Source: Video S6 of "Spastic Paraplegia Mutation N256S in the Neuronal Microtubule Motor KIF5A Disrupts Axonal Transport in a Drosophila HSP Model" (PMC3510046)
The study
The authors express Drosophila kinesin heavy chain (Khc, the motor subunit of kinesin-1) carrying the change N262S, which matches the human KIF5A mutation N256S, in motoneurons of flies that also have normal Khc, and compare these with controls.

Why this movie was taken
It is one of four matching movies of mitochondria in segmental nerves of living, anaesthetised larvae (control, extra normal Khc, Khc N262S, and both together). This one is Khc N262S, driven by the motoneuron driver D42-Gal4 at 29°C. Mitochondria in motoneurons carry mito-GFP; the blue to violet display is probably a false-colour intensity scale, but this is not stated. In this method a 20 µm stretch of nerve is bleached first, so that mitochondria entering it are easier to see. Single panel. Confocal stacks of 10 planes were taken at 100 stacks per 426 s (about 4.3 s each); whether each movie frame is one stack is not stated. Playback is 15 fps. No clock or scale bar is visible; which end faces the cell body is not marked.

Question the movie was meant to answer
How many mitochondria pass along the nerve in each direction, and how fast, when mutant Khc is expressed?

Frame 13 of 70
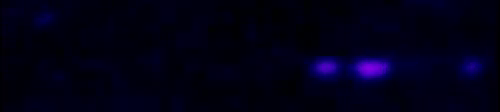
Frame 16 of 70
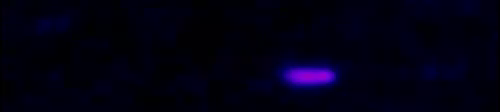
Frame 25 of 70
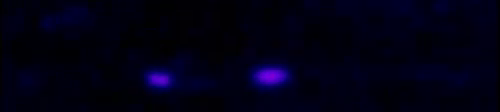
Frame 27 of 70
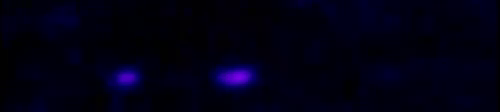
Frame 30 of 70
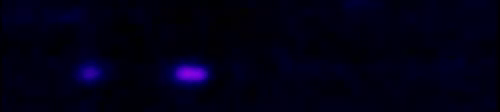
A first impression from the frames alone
Leader and follower slow at nearly the same places, at different times. Seen: the leader halts about a tenth of the field from the exit end at frames 32-34. About ten frames later the follower, after long steps, takes only short ones at or just beyond that place (frames 42-44), then runs out. At about three fifths, the leader's front barely advances between frames 13 and 14, and the follower then parks there at frames 16-20. At about a third, the follower stalls at frames 34-38, close to where the leader took a shorter step at 24-25. The notes treat these stalls as belonging to each mitochondrion. Repeated positions suggest a contribution from the track or axon: a microtubule end or gap, a docked bleached organelle, a narrowing, or stuck mutant kinesin. Each mitochondrion must still escape by itself, which would explain the staggered restarts. With two travellers and frequent pausing, coincidence remains a serious alternative.

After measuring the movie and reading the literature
Two mitochondria stall, but not at shared spots
Two mitochondria travelling one behind the other along a fly nerve pause now and then, but in six crossings of a place where another mitochondrion stopped, none stopped again and only two showed a short step nearby, which is no more than chance would give.

The claim needs three tests: that halts recur at the same place more than chance, that this is absent or weaker in control nerves, and that an obstacle lies there. The first came out against it (0 of 6 crossings gave a second halt, and near matches were no more than chance). The second cannot be run, because the control movies are too crowded to assign tracks. The third cannot be run, because nothing but mitochondria is labelled.

The individual pauses are real. The leader stands at x = 57-59 of 500 px in frames 32-34. The follower parks at 313-317 in frames 16-20 and at 146-151 in frames 33-38. Near the exit, where the leader stopped, the follower takes two short steps and runs out. At three fifths, the leader takes one short step and moves on. At one third, the follower's longest halt, the leader crosses in a 21 px step. A mitochondrion going the other way stopped at 373-376, and both travellers ran quickly through that place.

Short steps are common: the leader takes 11 in 34, and half of the field lies near one. The time spent at each position is slightly more alike between the two than after shuffling, but not beyond chance (p = 0.14-0.41). The same test finds two or three planted shared halts every time, but a single one only two thirds of the time. It therefore speaks against several common places, not against one weak one. Possible nerve drift limits matching to about 10-20 px.

Some measurements go the other way. In the mixed-genotype movie S7, a mitochondrion moved slowly within 12 px of 2 of 3 places where others halted (p = 0.11), including one match within 2 px (p = 0.04, uncorrected). The full dwell profiles there were unrelated (r = -0.06).

The paper shows what is evidently this movie, mirrored, as the third kymograph of Figure 5C', and the leader can be seen passing the follower's second stall without stopping. Its transport text deals with flux and velocity, not pause places. Recurrent pausing is known at microtubule ends in C. elegans and beside stationary mitochondria in zebrafish.

My reading, for these two mitochondria only, is ordinary stop-and-go movement with chance overlap (about 87%). An obstacle near the exit end remains possible (about 8%). Its cause, and any part played by mutant kinesin, is untested.

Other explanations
(a) A real local obstacle on the track near x about 55 (microtubule end, bleached resident, narrowing): about 8%. For: two slowings close together; known biology; axonal swellings exist in this genotype (Figure 4). Against: the follower does not halt there (p = 0.22); 26% of the field is near some slow stretch of the follower; no resident peak in the lane average at x = 50-58, 148 or 316, though bleaching would hide one.
(b) Stuck mutant kinesin as that obstacle: below 1%, untested; Khc is not imaged, and halts also occur in the control movies.
(c) Halts shared in time rather than place: about 3%. For: the leader's halt (32-34) and the follower's (33-38) begin within about one frame, about 90 px apart. Against: one event; the leader restarts while the follower stays.
(d) Nerve shift or stack jitter: about 2% for the main halts. Vertical jitter is shared, but horizontal steps correlate only 0.22, and one moves while the other stands. It could explain single short steps such as frames 13-14.

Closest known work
Nearest: PMC7873188 (opened). C. elegans synaptic vesicle precursors pause at marked microtubule ends, about a quarter of retrograde ones at any given end, the rest traversing. Same: fixed places with partial, individual stopping. Differs: at least 10 traversing and 5 pausing vesicles per site, marked ends, other cargo and animal. Its source, Yogev 2016, was not opened.
PMC6579510 (opened): zebrafish mitochondria pause more near a second, stationary mitochondrion. Differs: the obstacle is visible, 1234 transitions, no motor mutant.
PMC6823667 (opened): review citing Sood 2018 and Che 2016 (not opened) on stalling at stationary organelles and actin-rich regions.
PMC4705540 (opened): Drosophila larval nerves, mito-GFP in single axons; stationary and moving mitochondria and pauses are measured. The passages read do not test whether pause places recur.
Left as new: nothing that the evidence supports.

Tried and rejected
Looking for a bleached resident by averaging frames 47-64: no peak at the stall positions. Drift from the faint upper-left object: too dim and possibly mobile. Free two-component fits in frames 14-16 hit their bounds; replaced by fixed templates. S7 automatic traces jump between neighbouring objects in places (D around frames 50-55), and of nine halt segments only seven were crossed by another trace. In three of those seven (the halts at x about 164, 126 and 129; the last two are one docked mitochondrion) a crossing trace had dwell at its 82nd-89th percentile, so the main S7 trace B was checked against peaks and retested. Not run, because the data do not allow it: the same test in control nerves, microtubule ends, tagged Khc, a second mitochondrial colour.

